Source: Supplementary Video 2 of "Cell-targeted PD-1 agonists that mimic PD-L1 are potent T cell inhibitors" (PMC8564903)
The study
The authors build bispecific molecules (ImmTAAI) that join a T cell receptor, which binds a preproinsulin peptide on HLA-A2 of pancreatic beta cells, to an antibody or ligand designed to engage PD-1 on T cells. They test in culture how these affect T cell activity.

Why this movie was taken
It is part of the T cell killing assay. Human EndoC-βH2 beta cells (targets) express HLA-A2 and NucLight Red, which labels their nuclei (red/orange); they are pulsed with a different preproinsulin peptide, recognised by the T cells. Human CD8+ T cells of clone 4b, transduced with PD-1, carry no stated label. Here 1.6 nM H5 ImmTAAI is present; the companion Video 1 is the co-culture without it. Single panel: red fluorescence over a greyscale transmitted-light image, Incucyte S3. Printed clock runs from 0d 0h 0m to 4d 18h 0m, about 3 h per frame. Field 1.20 x 0.80 mm; scale bar 400 µm.

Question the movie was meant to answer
What happens to the number and appearance of red target cells over time when cultured with these T cells and H5 ImmTAAI?

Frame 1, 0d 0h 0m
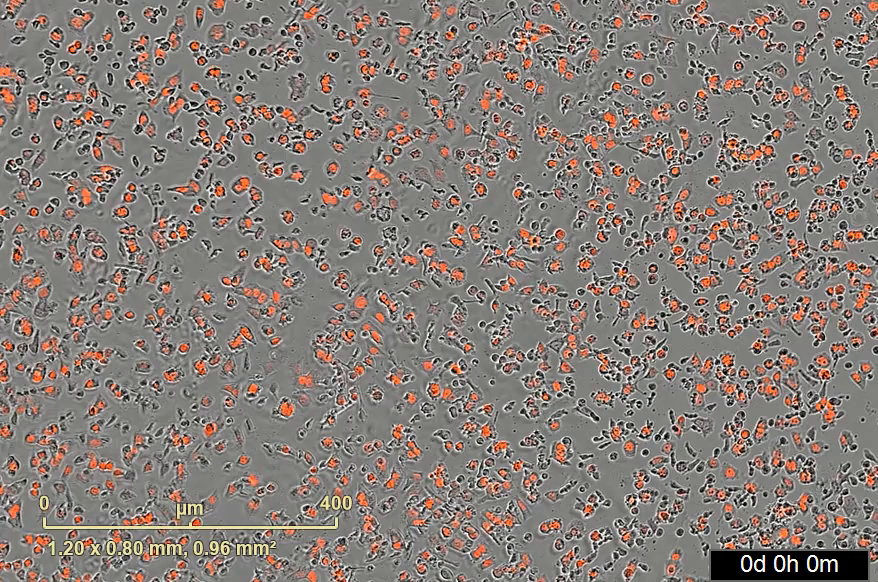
Human beta cells and the CD8+ T cells that can kill them share this dish, and the experiment asks whether PD-1 signalling, delivered at the point of contact, protects the beta cells. EndoC-βH2 targets display preproinsulin peptides on HLA-A2. When a clone 4b T cell recognises the pulsed peptide, it would be expected to form a synapse and release perforin and granzymes. The H5 ImmTAAI should dock on a different preproinsulin peptide on the same beta cell, so it need not compete with the T cell's own receptor, and engage PD-1 on the attached T cell. In other work, PD-1 ligated close to an engaged receptor recruits the phosphatase SHP-2 and damps activation.

At the start, the target population is abundant: NucLight Red marks nuclei across the whole field, many in flattened, angular or spindle-shaped adherent cells and others in rounder cells or small groups. Small unlabelled cells, probably mostly T cells, lie between and against them, some rounded and some elongated, so contact is already possible. Elongation suggests motility, but one frame cannot show it, nor tell T cells from unlabelled beta cells or debris. Rounded targets may be incompletely spread, stressed or already attacked. Persisting nuclei in spread cells would indicate survival; shrinkage and loss of NucLight Red would suggest death, though only comparison with Video 1 can credit H5.

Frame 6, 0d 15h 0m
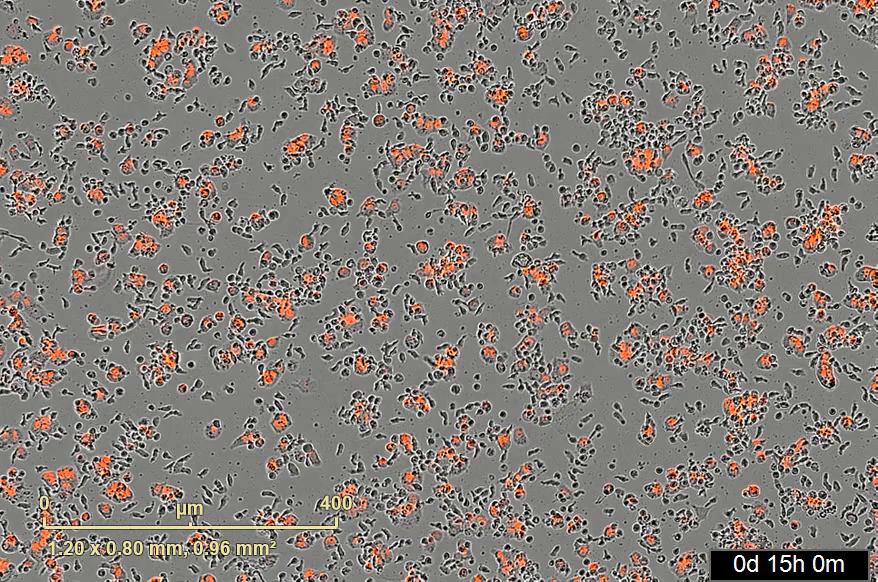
The beta cells and T cells have gathered into mixed clusters, so H5 has not prevented close contact, and part of the target population is lost or hidden. Most angular, spread targets present at the start have rounded or been drawn into clumps by about 3 h; these then consolidate more slowly, opening bare ground between them. Small unlabelled cells, probably T cells, crowd around the labelled nuclei, while others remain scattered and elongated. Their shapes and changing arrangement support motility. T cells probably hold on through LFA-1–ICAM-1 and receptor–peptide contacts, although T cells adhering to each other, or beta cells aggregating on their own, could contribute.

NucLight Red falls from about 7.6% to 5.1% of the field, mostly within 3 h, and distinguishable nuclei fall from roughly 700 to 430. The better-focused half of the field loses as much as the other, so early defocus does not explain it. Rounding shrinks nuclei, and clumping and overlying cells hide them, so not all of the fall is death. In the companion well without H5, label drops further, to about two-fifths of its start against two-thirds here. That fits PD-1 signalling weakening early killing without abolishing it.

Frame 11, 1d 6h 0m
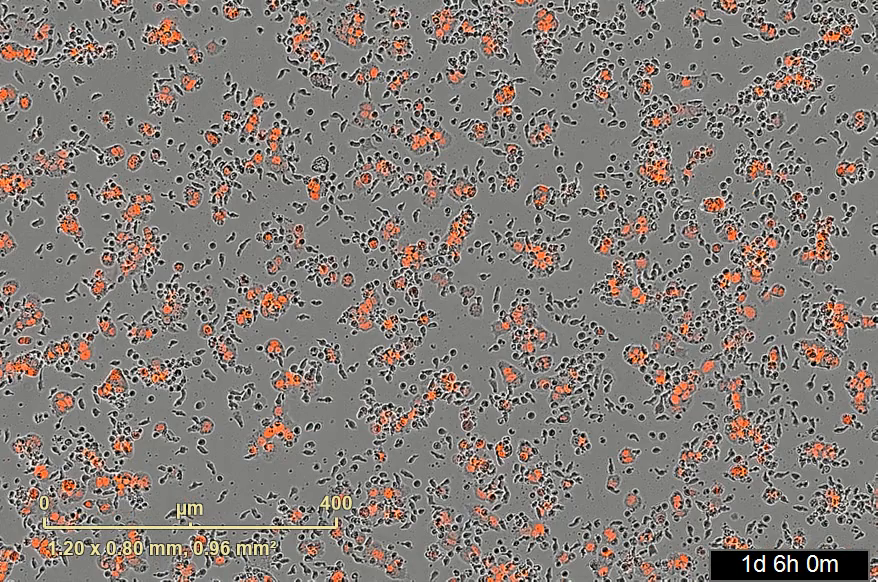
The beta cells pass their low point and begin to recover beside the T cells. NucLight Red stays near 5% of the field, is lowest at about 1d 0h, and reaches 5.7% by 1d 6h, while the mixed clusters shift and merge locally. Distinguishable nuclei reach their minimum at the same time, about half the starting number, then stop falling. Small unlabelled cells, probably T cells, rearrange around labelled groups and remain elongated between clusters, so they still look motile and in contact.

Several targets now show broader, smoother labelled nuclei, some within pale, flattened cell bodies, suggesting that survivors are re-spreading or holding on to the substrate. Other patches are dim or broken, so scattered death may continue, although overlying T cells can also break up a nucleus's outline.

Contact without further clearance fits PD-1 signalling restraining granule release. The companion well without H5 also levels off at about this time, but with only about three-tenths of its starting label against three-quarters here. The halt itself therefore need not come from H5; T cell exhaustion, fading peptide or target regrowth could produce it in both wells.

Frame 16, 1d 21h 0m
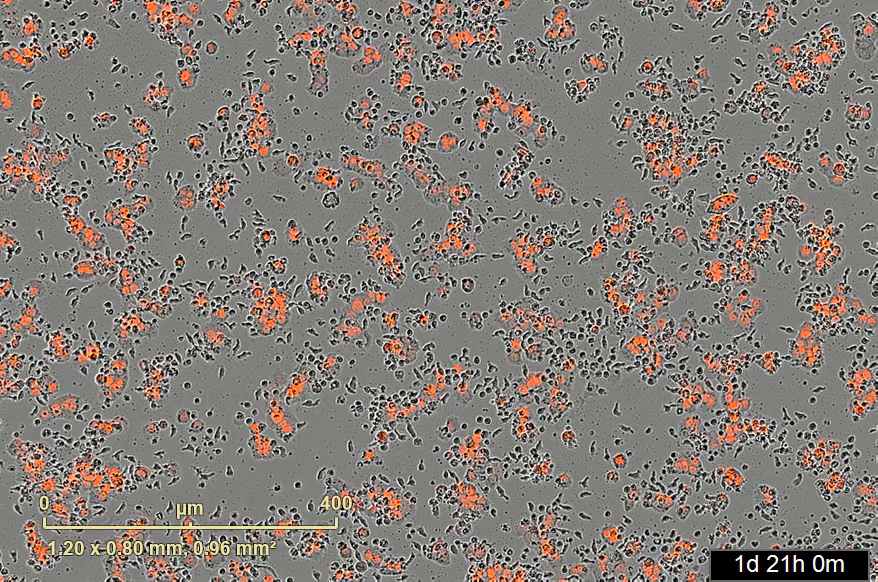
The surviving beta cells are pulling together into larger, more cohesive islands, and their NucLight Red now increases, from about 5.7% to 7.1% of the field over these 15 h. Neighbouring groups join stepwise: one loose group gathers into a compact rosette of many intact-looking nuclei by about 1d 15h to 1d 18h and is still there at 1d 21h, while other targets line up in short chains. Distinguishable nuclei rise by about a fifth and isolated nuclei stay about the same size, so the gain is not simply nuclear swelling. A few dim or broken patches remain.

Beta cells in other cultures bind one another through E-cadherin and N-CAM, which probably drives this regrouping, with T cell crawling perhaps helping to push groups together. EndoC-βH2 cells elsewhere double in about 5 days (PMC4178124), so division could supply roughly a third of the gain; nuclei emerging from under T cells probably add to it.

Small unlabelled cells, probably T cells, still change position and shape beside the islands, so lost motility does not explain the survival. Restraint through PD-1 remains plausible, but packing may also shield interior targets from contact.

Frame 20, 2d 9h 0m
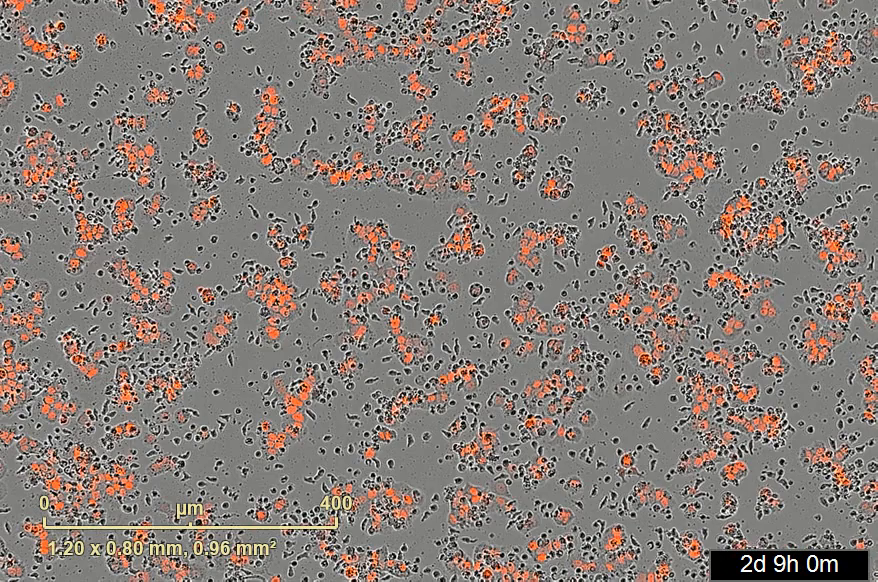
The beta cells keep gaining beside the T cells while their islands go on remodelling: NucLight Red rises from about 7.1% to 8.2% of the field over these 12 h. Two neighbouring chains of targets close into one ring-like island by about 2d 3h and it holds to 2d 9h, yet a loose group nearby splits into pairs and small knots whose nuclei stay labelled. The earlier picture of steady gathering was therefore too one-way: adhesions between beta cells are probably being made and broken, perhaps with T cells wedging between them.

Small unlabelled cells, probably T cells, fill much of the ring's interior, and labelled nuclei beside them remain smooth and rounded. That weakens shielding by tight packing as the main protection, and fits PD-1 restraint acting at contact. Exhaustion or fading of the pulsed peptide, which can dissociate from HLA-A2 over days, remains possible. Division and unmasking together probably supply the gain, and a few dim patches leave room for slow, scattered killing beneath it.

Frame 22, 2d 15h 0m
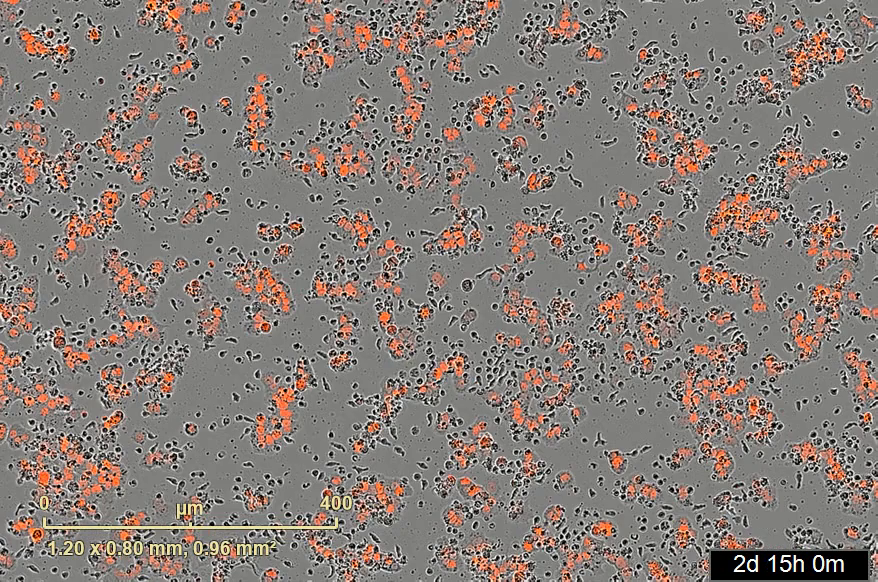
The beta cells go on surviving as their islands break and re-form, with no clear net loss of NucLight Red over these 6 h. A long, bent chain of targets separates at its corner by 2d 12h, and by 2d 15h one arm has drawn up into a compact island, as if tension pulled a weak junction apart. Elsewhere small neighbouring groups link into a chain. Actin-myosin contraction acting through cell-cell adhesions probably drives both outcomes, with T cells perhaps prying or pushing at the joints.

The ring-like island has partly filled with labelled nuclei, so its open centre was a passing arrangement rather than a stable structure.

Small unlabelled cells, probably T cells, gather more densely around one target group, yet bright nuclei persist among them. That crowding again fits attachment without efficient killing, as PD-1 restraint predicts, though T cells binding each other could also cause it. Small broken patches leave room for occasional death.

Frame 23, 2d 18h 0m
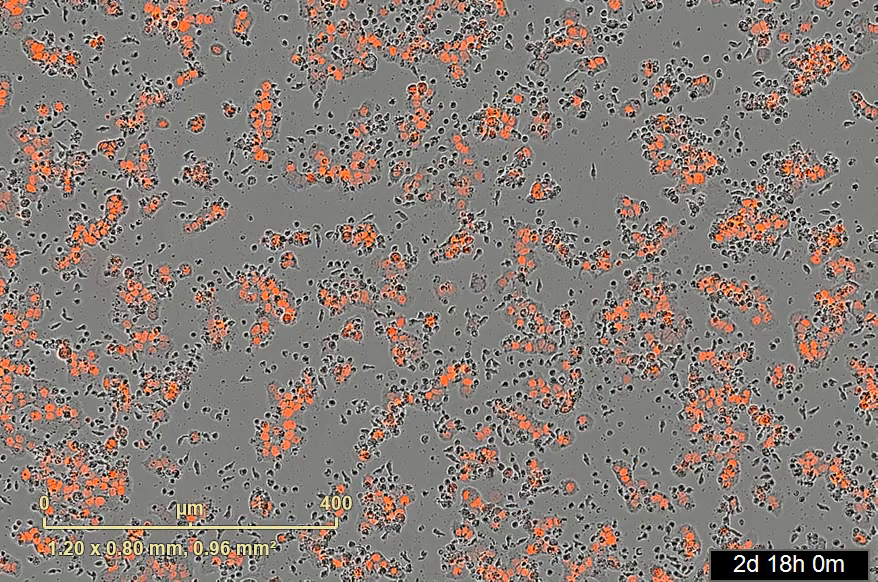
The beta cells are still holding out, and some islands now loosen and flatten slightly instead of tightening. NucLight Red edges up by about 7% over these 3 h, little more than the scatter between neighbouring frames. In one curved island near the scale bar, nuclei that had merged into a bright band now lie as separate smooth discs, with small unlabelled cells, probably T cells, in the gap between them. The large island beside it opens in a similar way. The beta cells are probably relaxing contractile tension and regaining grip on the substrate, although a small focus change could also sharpen nuclear outlines.

T cell contact remains unevenly distributed. Elongated cells have rearranged across bare ground, while one dense crowd still clings to a target group that keeps its label. A lone rounded target nearby, already dimly labelled at 2d 15h, loses its refractile rim as unlabelled cells come to lie against it, but its label is about as strong as before. It therefore gives no evidence of killing, or that isolated targets are more vulnerable; contact still rarely leads to visible clearance.

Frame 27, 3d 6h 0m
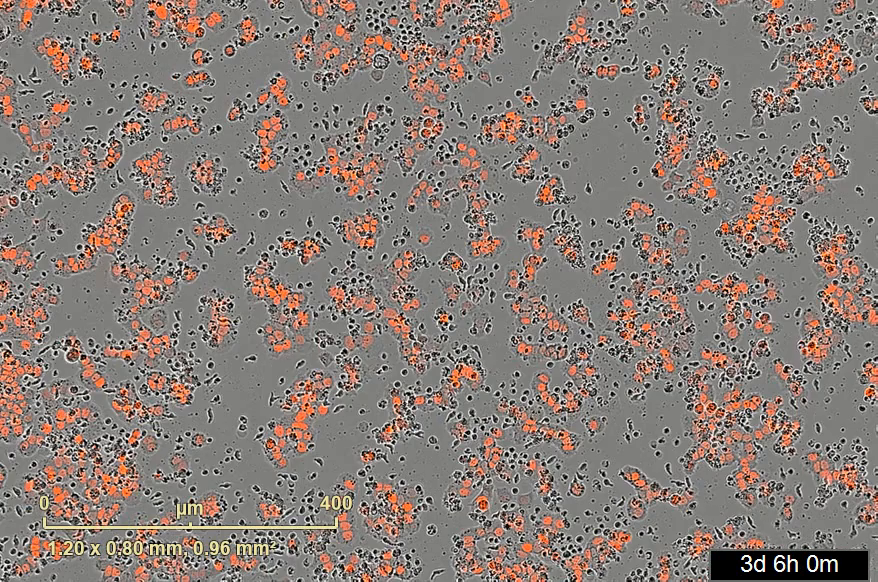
The beta cells are gaining against the T cells: NucLight Red rises from about 9.0% to 10.2% of the field over these 12 h, while islands loosen and re-form. In the upper right of the culture, an island that already had a small gap opens wider by about 3d 0h into a loop, and by 3d 6h has broken into a bent chain and a separate knot, with a dense crowd of small unlabelled cells, probably T cells, between it and the next island. Its smooth nuclei persist, so this looks like weakened cell-cell junctions, perhaps wedged apart by T cells, rather than clearance. An elongated island elsewhere bends, then shortens and broadens by 3d 6h, consistent with contractile tension drawing its cells together.

Protection is probably incomplete. One target at the end of a short chain, with T cell-like cells against it, stays round and refractile with faint label throughout. That is long for mitosis, so it is probably dying or arrested. A short row of targets also tightens into a coated knot with broken label, which could be masking.

Free unlabelled cells are now smaller and less often elongated than around 1d 21h, and the companion well without H5 shows the same. Fading T cell activity may therefore help survival independently of PD-1 restraint.

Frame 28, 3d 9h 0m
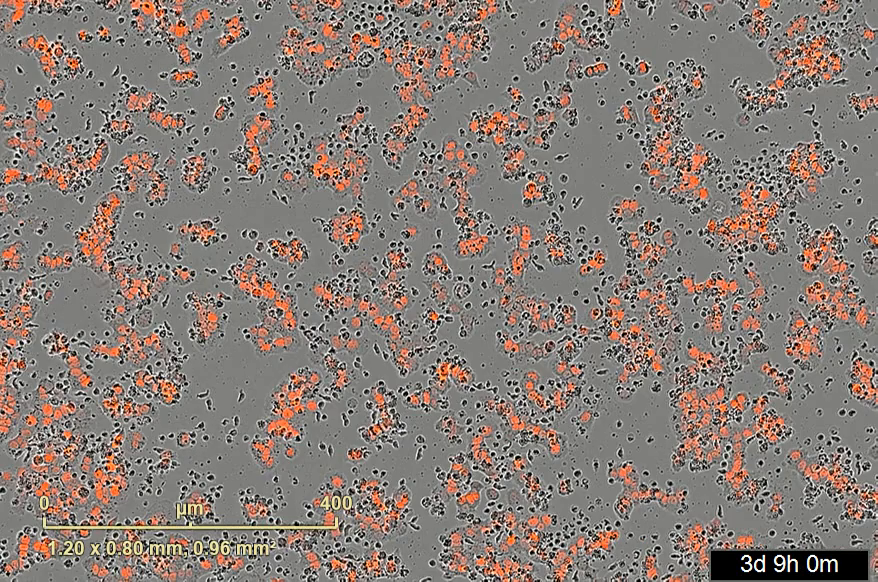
The beta cells keep most of their labelled nuclei while the contacts between them break and re-form within 3 h, with no clear net change in NucLight Red. Left of centre, an elongated island sheds its tail as a separate four-nucleus group, while its main body straightens and reaches the island below. Contractile tension probably pulled a thin junction apart. A compact neighbour opens into an arch, with small unlabelled cells, probably T cells, along its inner side; they may have wedged in, or simply filled the gap.

One T cell-coated group whose label looked striped and broken at 3d 6h now shows broader, smooth nuclei. Its targets were therefore probably masked rather than dying, which weakens the use of broken label as evidence of local killing. Nearby, the target at the end of a short chain, round and refractile since about 2d 12h with fading label, is gone, and a T cell-like crowd occupies its place. After some 18 h of rounding, death is likelier than masking or division, though what killed it is not shown. The chain's other nuclei persist, so clearance does not spread. Restraint through PD-1 still fits.

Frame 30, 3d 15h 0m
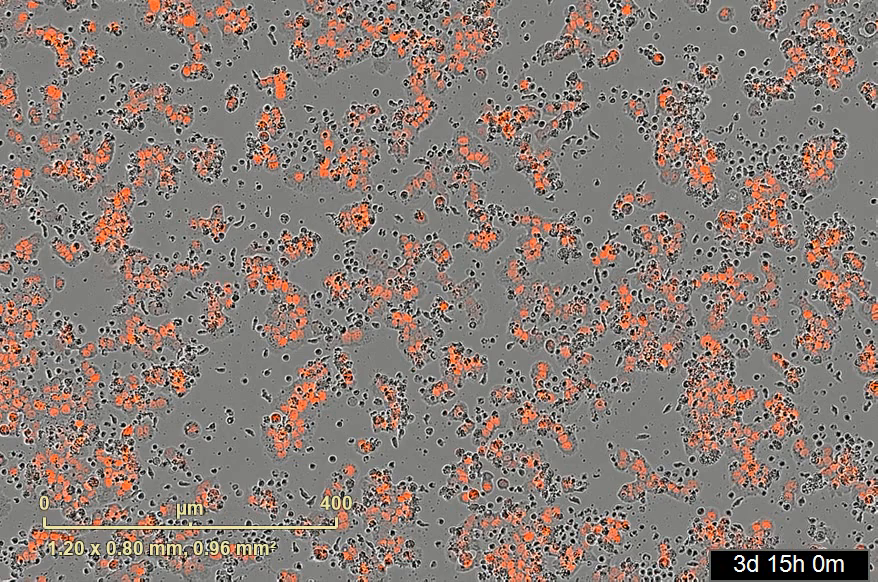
The beta cells are dividing as well as surviving. In a T cell-coated column left of centre, a bright target becomes two small, round, refractile labelled cells lying side by side at 3d 12h, and by 3d 15h two flat labelled nuclei lie there, as expected of a mitosis caught near its end. NucLight Red rises by about 5% over these 6 h, close to the scatter between frames but continuing the climb.

Cohesion and spreading remain reversible. In one curved island left of centre, the hooked lower end broadens by 3d 15h into a flat sheet of smooth, separate nuclei inside a pale cell border, so these survivors are probably regaining grip on the substrate. Nearby, a continuous chain shortens by 3d 12h, then parts into two labelled knots with small unlabelled cells, probably T cells, at the break. The neighbouring arch partly closes and reopens, which suggests fluctuating tension within the island more than steady T cell wedging.

The T cell-like crowd that replaced the rounded target still shows only dim, broken label after 6 h, supporting death there. Targets in adjacent groups stay labelled, so killing remains local, consistent with partial PD-1 restraint but equally with T cells that have lost potency or peptide to recognise.

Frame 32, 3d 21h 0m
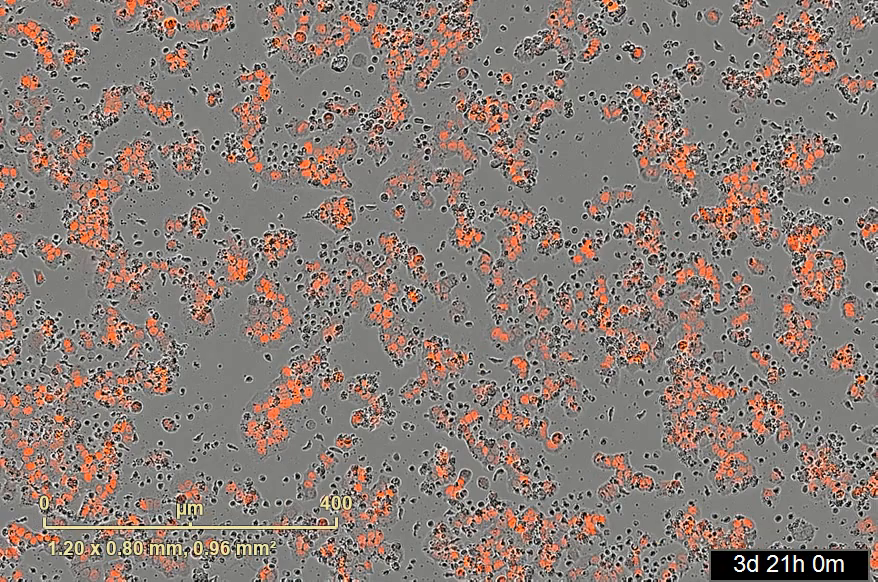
The beta cells keep trading cell-cell cohesion for grip on the substrate, and NucLight Red shows no clear net change over these 6 h. The curved island left of centre thins at its neck by 3d 18h and has parted by 3d 21h: its upper arm draws up into a compact knot, while the lower sheet stays spread, its smooth nuclei inside a broad, pale cell border. The anchored sheet probably resisted the arm's contraction until the thin junction failed. The island above the scale bar gains a similar pale margin, strengthening the case for re-spreading survivors.

Cohesion also forms anew, but briefly: in the upper left, a chain of targets joins a neighbouring T cell-coated knot by 3d 18h, then lets go by 3d 21h, its free end now pointing toward a small island below. The knot keeps its label.

A small cross-shaped group coated with probable T cells splits, leaving dim but whole nuclei in one part, so its targets had been at least partly masked. Contact without clearance still fits PD-1 restraint, but does not exclude T cells that have lost potency.

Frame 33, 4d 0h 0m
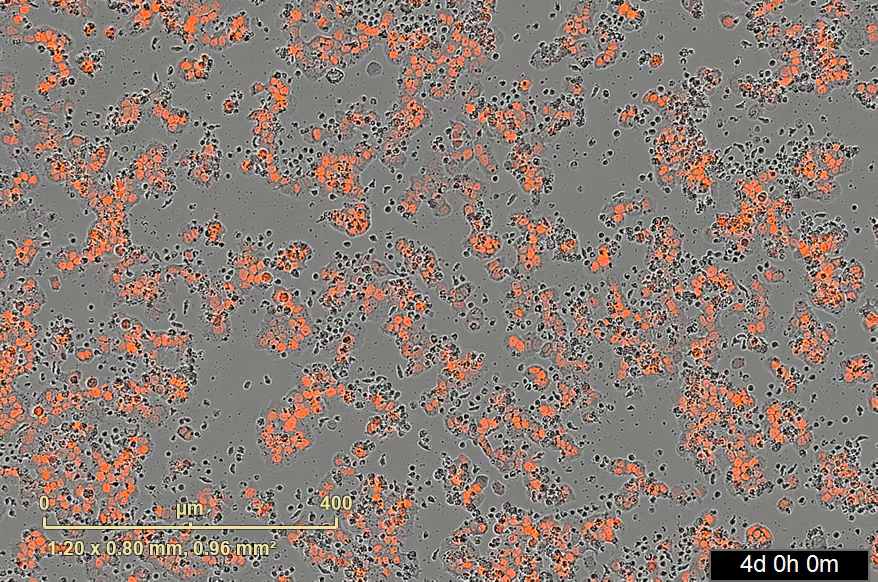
The beta cells are still more engaged in joining up than in dying: NucLight Red edges up by about 7% over these 3 h, only a little beyond frame-to-frame scatter. The island above the scale bar turns its upper arm toward a neighbouring group coated with probable T cells and meets it. Left of centre, a small separate group joins the foot of a tall column of targets, whose middle narrows, as if tension ran along it. In the upper left, the free end of the chain reaches the small island below. Cadherin-type adhesions and actin-myosin pull probably act together here.

In the wide island between the column and the scale bar, granular cells had covered the middle; more smooth, paler nuclei now show there, so those targets were probably masked rather than lost. Unmasking therefore adds to the gain.

Several labelled cells on or beside islands look round and refractile. After the pair of daughters seen at 3d 12h, some are probably dividing, though detachment or early death is possible and one frame cannot say which. PD-1 restraint still fits, without being proven.

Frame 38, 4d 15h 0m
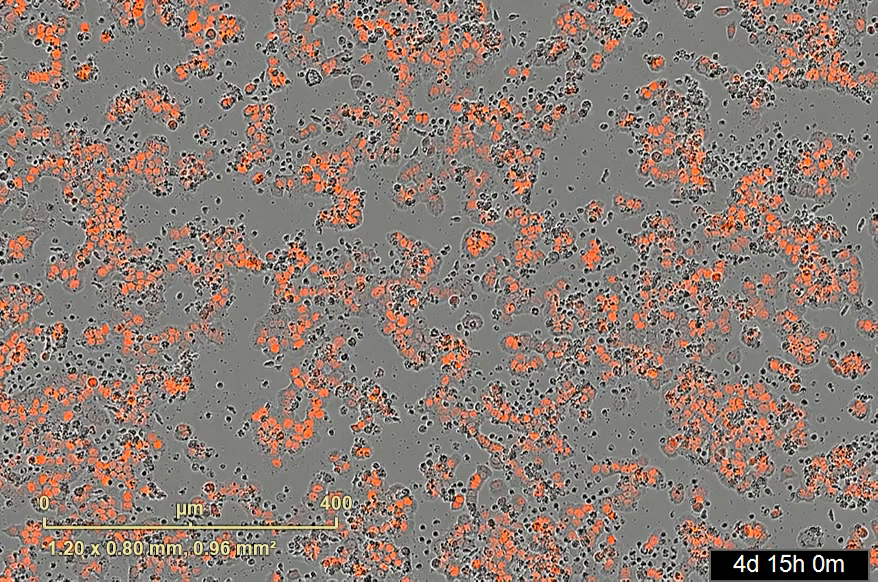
The beta cells are multiplying and joining into wider networks: NucLight Red rises from about 11.8% to 13.5% of the field over these 15 h. Left of centre, one labelled target rounds up beside its island by 4d 3h and is replaced by flat, closely set nuclei at the island's edge by 4d 6h, probably a division. Two small target groups reach the neighbouring island by 4d 6h and help bridge it to the next by 4d 9h; by 4d 15h the network arches around bare ground. Small unlabelled cells, probably T cells, crowd this bridge, yet it holds, so their contact does not prevent beta cells adhering to each other.

In the lower right, two arms merge by about 4d 6h into a broad island whose smooth nuclei become more evenly spaced. Spreading, unmasking and division probably all contribute. The island above the scale bar instead opens into a ring, its nuclei persisting around a paler middle.

Other round, refractile labelled cells recur without visible clearance around them; a rounding that lasts only one frame fits mitosis better than death, but most fates are unresolved. Continued survival fits PD-1 restraint, but after four days lost T cell potency or peptide could suffice.

